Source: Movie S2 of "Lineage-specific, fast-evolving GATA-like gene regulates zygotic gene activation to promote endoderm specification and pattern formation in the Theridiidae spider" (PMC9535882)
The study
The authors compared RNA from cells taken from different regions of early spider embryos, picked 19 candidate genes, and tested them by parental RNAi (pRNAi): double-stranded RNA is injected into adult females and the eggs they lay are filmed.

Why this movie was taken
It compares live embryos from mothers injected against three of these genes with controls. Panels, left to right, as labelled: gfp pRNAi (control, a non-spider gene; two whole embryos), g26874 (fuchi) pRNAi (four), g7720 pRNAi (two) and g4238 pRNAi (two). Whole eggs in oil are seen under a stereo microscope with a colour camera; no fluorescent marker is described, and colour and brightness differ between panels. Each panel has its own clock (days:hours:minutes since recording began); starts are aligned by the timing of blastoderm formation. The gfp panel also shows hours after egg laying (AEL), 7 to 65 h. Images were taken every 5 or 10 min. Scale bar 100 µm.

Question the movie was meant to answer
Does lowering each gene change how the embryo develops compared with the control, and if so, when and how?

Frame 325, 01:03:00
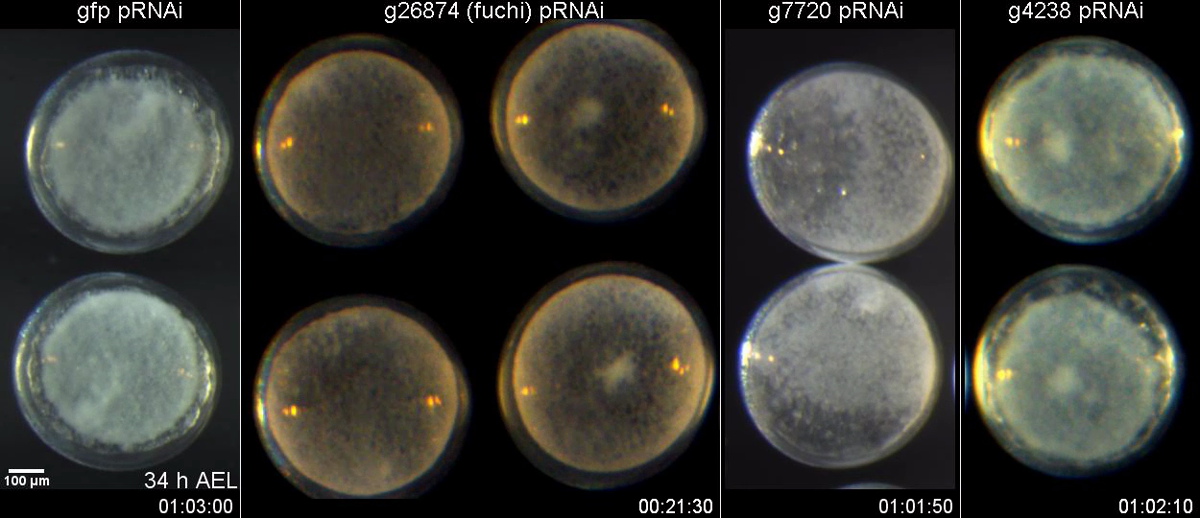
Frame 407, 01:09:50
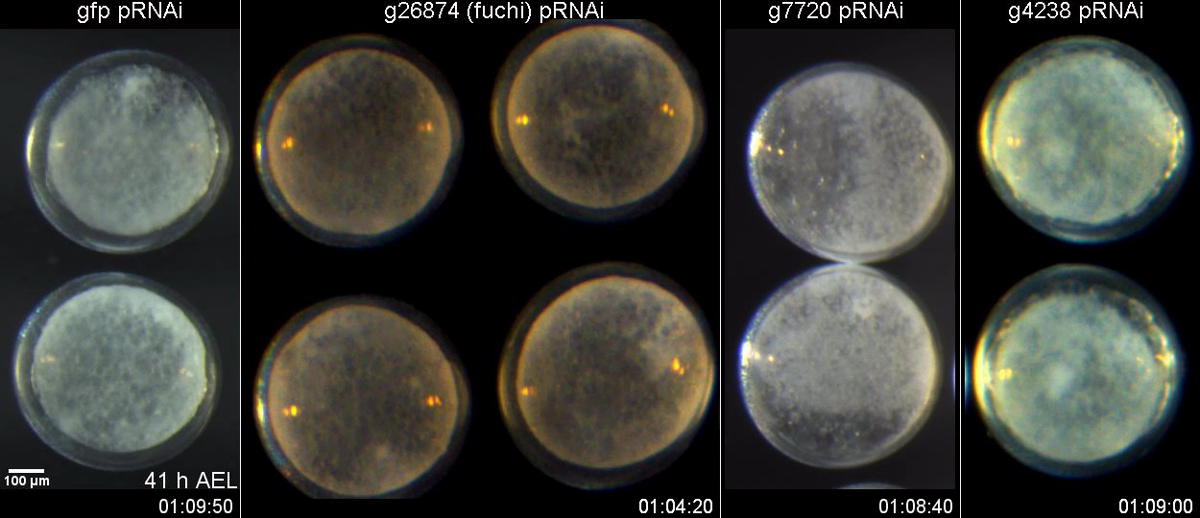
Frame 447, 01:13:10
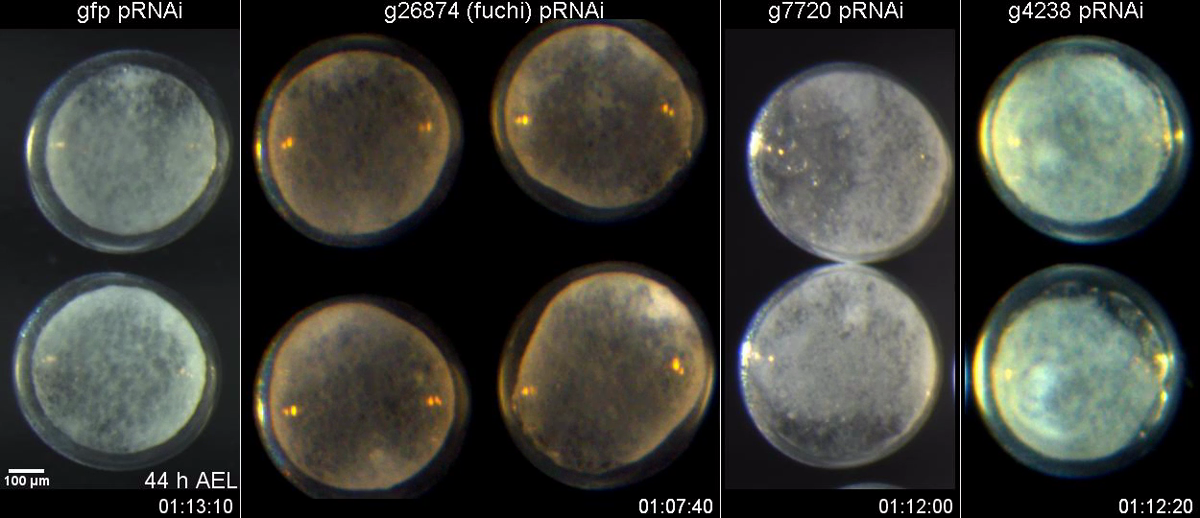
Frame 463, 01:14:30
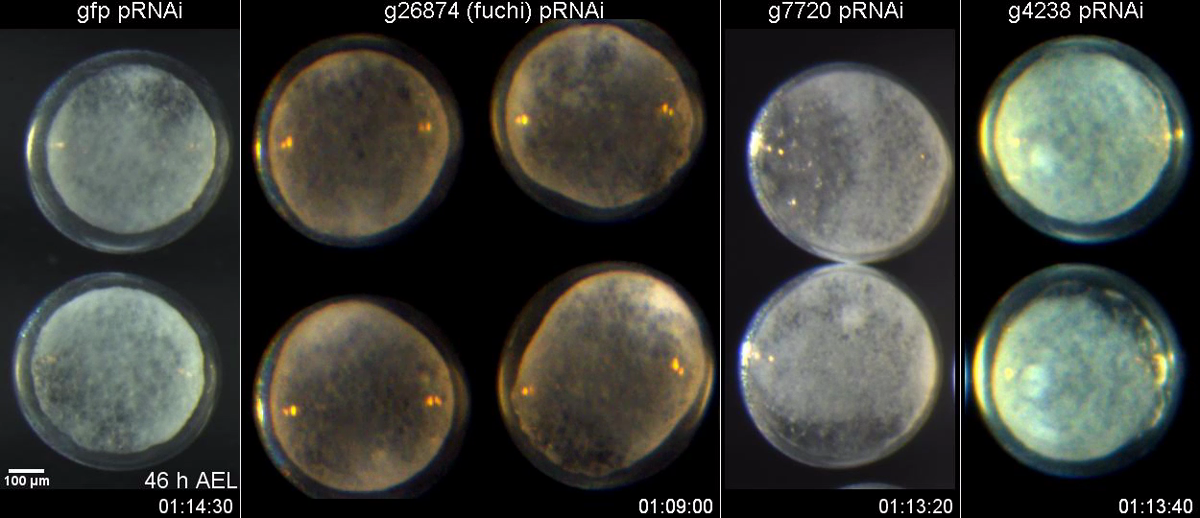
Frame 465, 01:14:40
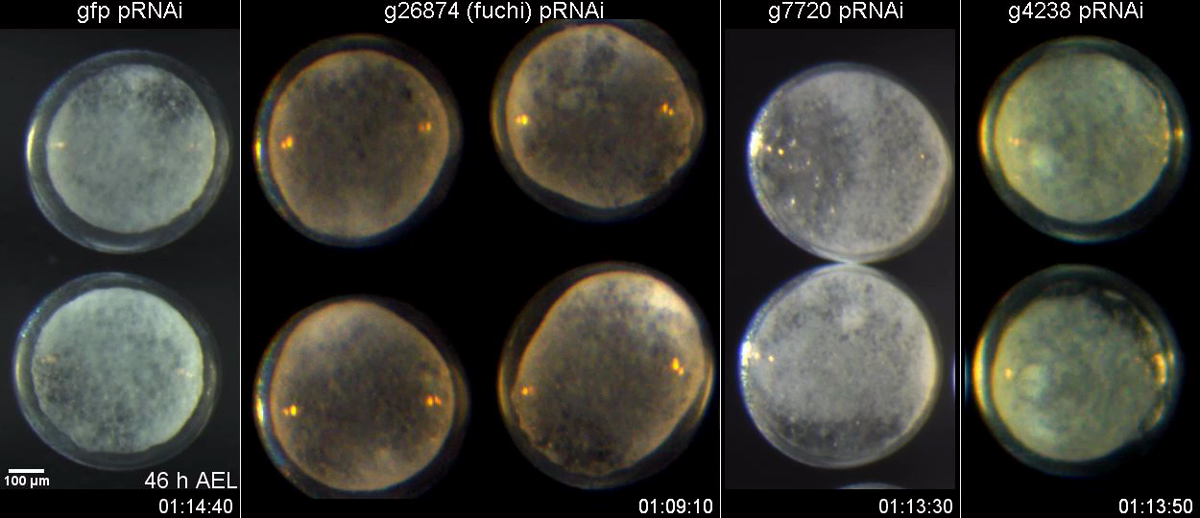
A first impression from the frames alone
Disc closes normally but the cumulus stays put. Frames show g4238 discs becoming smooth and ringed by sparse cells along with the control, yet their clusters stay near the centre for many hours after the control's cumulus nears the rim. Small shifts occur in both embryos in the same direction, so turning is likely. Inference: g4238 may act in cumulus movement or its guidance rather than in disc formation, separating it from fuchi and g7720. Established work shows patched knockdown also leaves the cumulus central (PMC5574703).

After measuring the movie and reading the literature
Spider organiser cells fail to migrate without g4238
When gene g4238 (already known as Ets4) is silenced, the spider embryo's disc forms normally but, in both embryos filmed, the cell cluster that should travel to the disc's edge stays near the middle and dims, as this paper and a 2017 paper already report.

In this spider, a cluster of cells, the cumulus, forms beneath the centre of the germ disc and travels to its rim, carrying the Dpp signal that promotes the dorsal side. The first reader saw that g4238 knockdown embryos build a normal disc while the cluster stays central, and suggested a role in cumulus movement or guidance. These images have no cell label, so what follows concerns a bright patch; cause and mechanism come from print.

The lack of migration is real in 2 of 2 g4238 embryos, with migration in 2 of 2 gfp embryos. Between frames 265 and 345 the patch moved 9 and 11 µm relative to the disc, against 159 and 171 µm in gfp, and nine tracker settings agree. Disc texture moved at most 14 µm, and the measurement recovers an imposed drift, so turning cannot hide a migration. Discs closed no later than in controls, arguing against delay. Both wild-type embryos of Movie S1 migrate.

Whether the cluster simply stays until frame 465 is less clear. It dims in 2 of 2 embryos between about frames 275-301 and 381-421. Against complete dispersal, it never falls to the level of the surrounding disc and no widening was measured. Later it brightens again, with a crescent beside it in the lower embryo; I weakly favour tissue bulging at the closed blastopore. Exposure climbs and then drops at frame 465.

The source paper describes this movie in those terms: failure to initiate cumulus migration at early stage 5, then disassembly and dispersal, with a tail-like protrusion in many embryos. Fig. 3A states it, and Fig. S2 repeats it with two non-overlapping dsRNAs in four females. It identifies g4238 as Pt-Ets4. The 2017 study that the first reader cited for patched, PMC5574703, is itself the study of this gene: the disc forms, the cumulus stays central until early stage 5 and then disperses, nuclear pMad is absent and Pt-ptc expression is unaffected, whereas patched knockdown leaves an intact, signalling cumulus.

So the reader was right that the visible defect is in the cumulus and not in disc formation. Print favours loss of cumulus integrity over failed guidance; this movie alone does not prove that. The pMad staining and second dsRNA proposed as tests are already published. The finding is correct in its core and already reported; interest is low.

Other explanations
1. Stalled but intact cumulus, a guidance or Hedgehog defect as after patched knockdown: about 8% for these embryos. For: central, never fully lost, no measured widening. Against: dims in 2 of 2; PMC5574703 contrasts the two phenotypes directly and finds Pt-ptc expression unaffected and pMad absent.
2. Rotation hiding migration: under 1%. Disc texture moves 14 µm or less, validated.
3. Delay or clock misalignment: about 1%. Discs close no later than gfp and shape changes follow.
4. Off-target dsRNA: about 1%. Two non-overlapping dsRNAs agree.
5. Sub-point: late spot is the persisting or re-condensed cumulus, about 45%. For: same place, never below background. Against: dip first, then crisp texture and a crescent.

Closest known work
PMC9535882 (source; opened): same observation in the same movie; it gives no displacements.
PMC5574703 (opened), Pechmann et al. 2017: same species and gene (aug3.g4238 = Pt-Ets4). Disc and primary thickening form; cumulus stays central until early stage 5, then disappears; no nuclear pMad; posterior tube; two non-overlapping fragments. The first reader cited it for patched, but its main subject is this gene. What differs: it reports loss of integrity and signalling, not failed guidance. Left as new here: only the displacement numbers.
PMC4982120 and PMC4618530 (search results only; not opened): background.

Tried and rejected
Rotation hiding migration: rejected with imposed-drift control. Tracker-setting dependence: rejected over nine settings. Delay: rejected by eye. Half-radius: did not show dispersal. Full disappearance of the patch: not found. gfp contrast after about 325: not used, rim effects. Movie S1 left track after about frame 302 wanders back and is not used. One script returned no output and was rerun as a check. Comparison with fuchi and g7720 was by eye only.

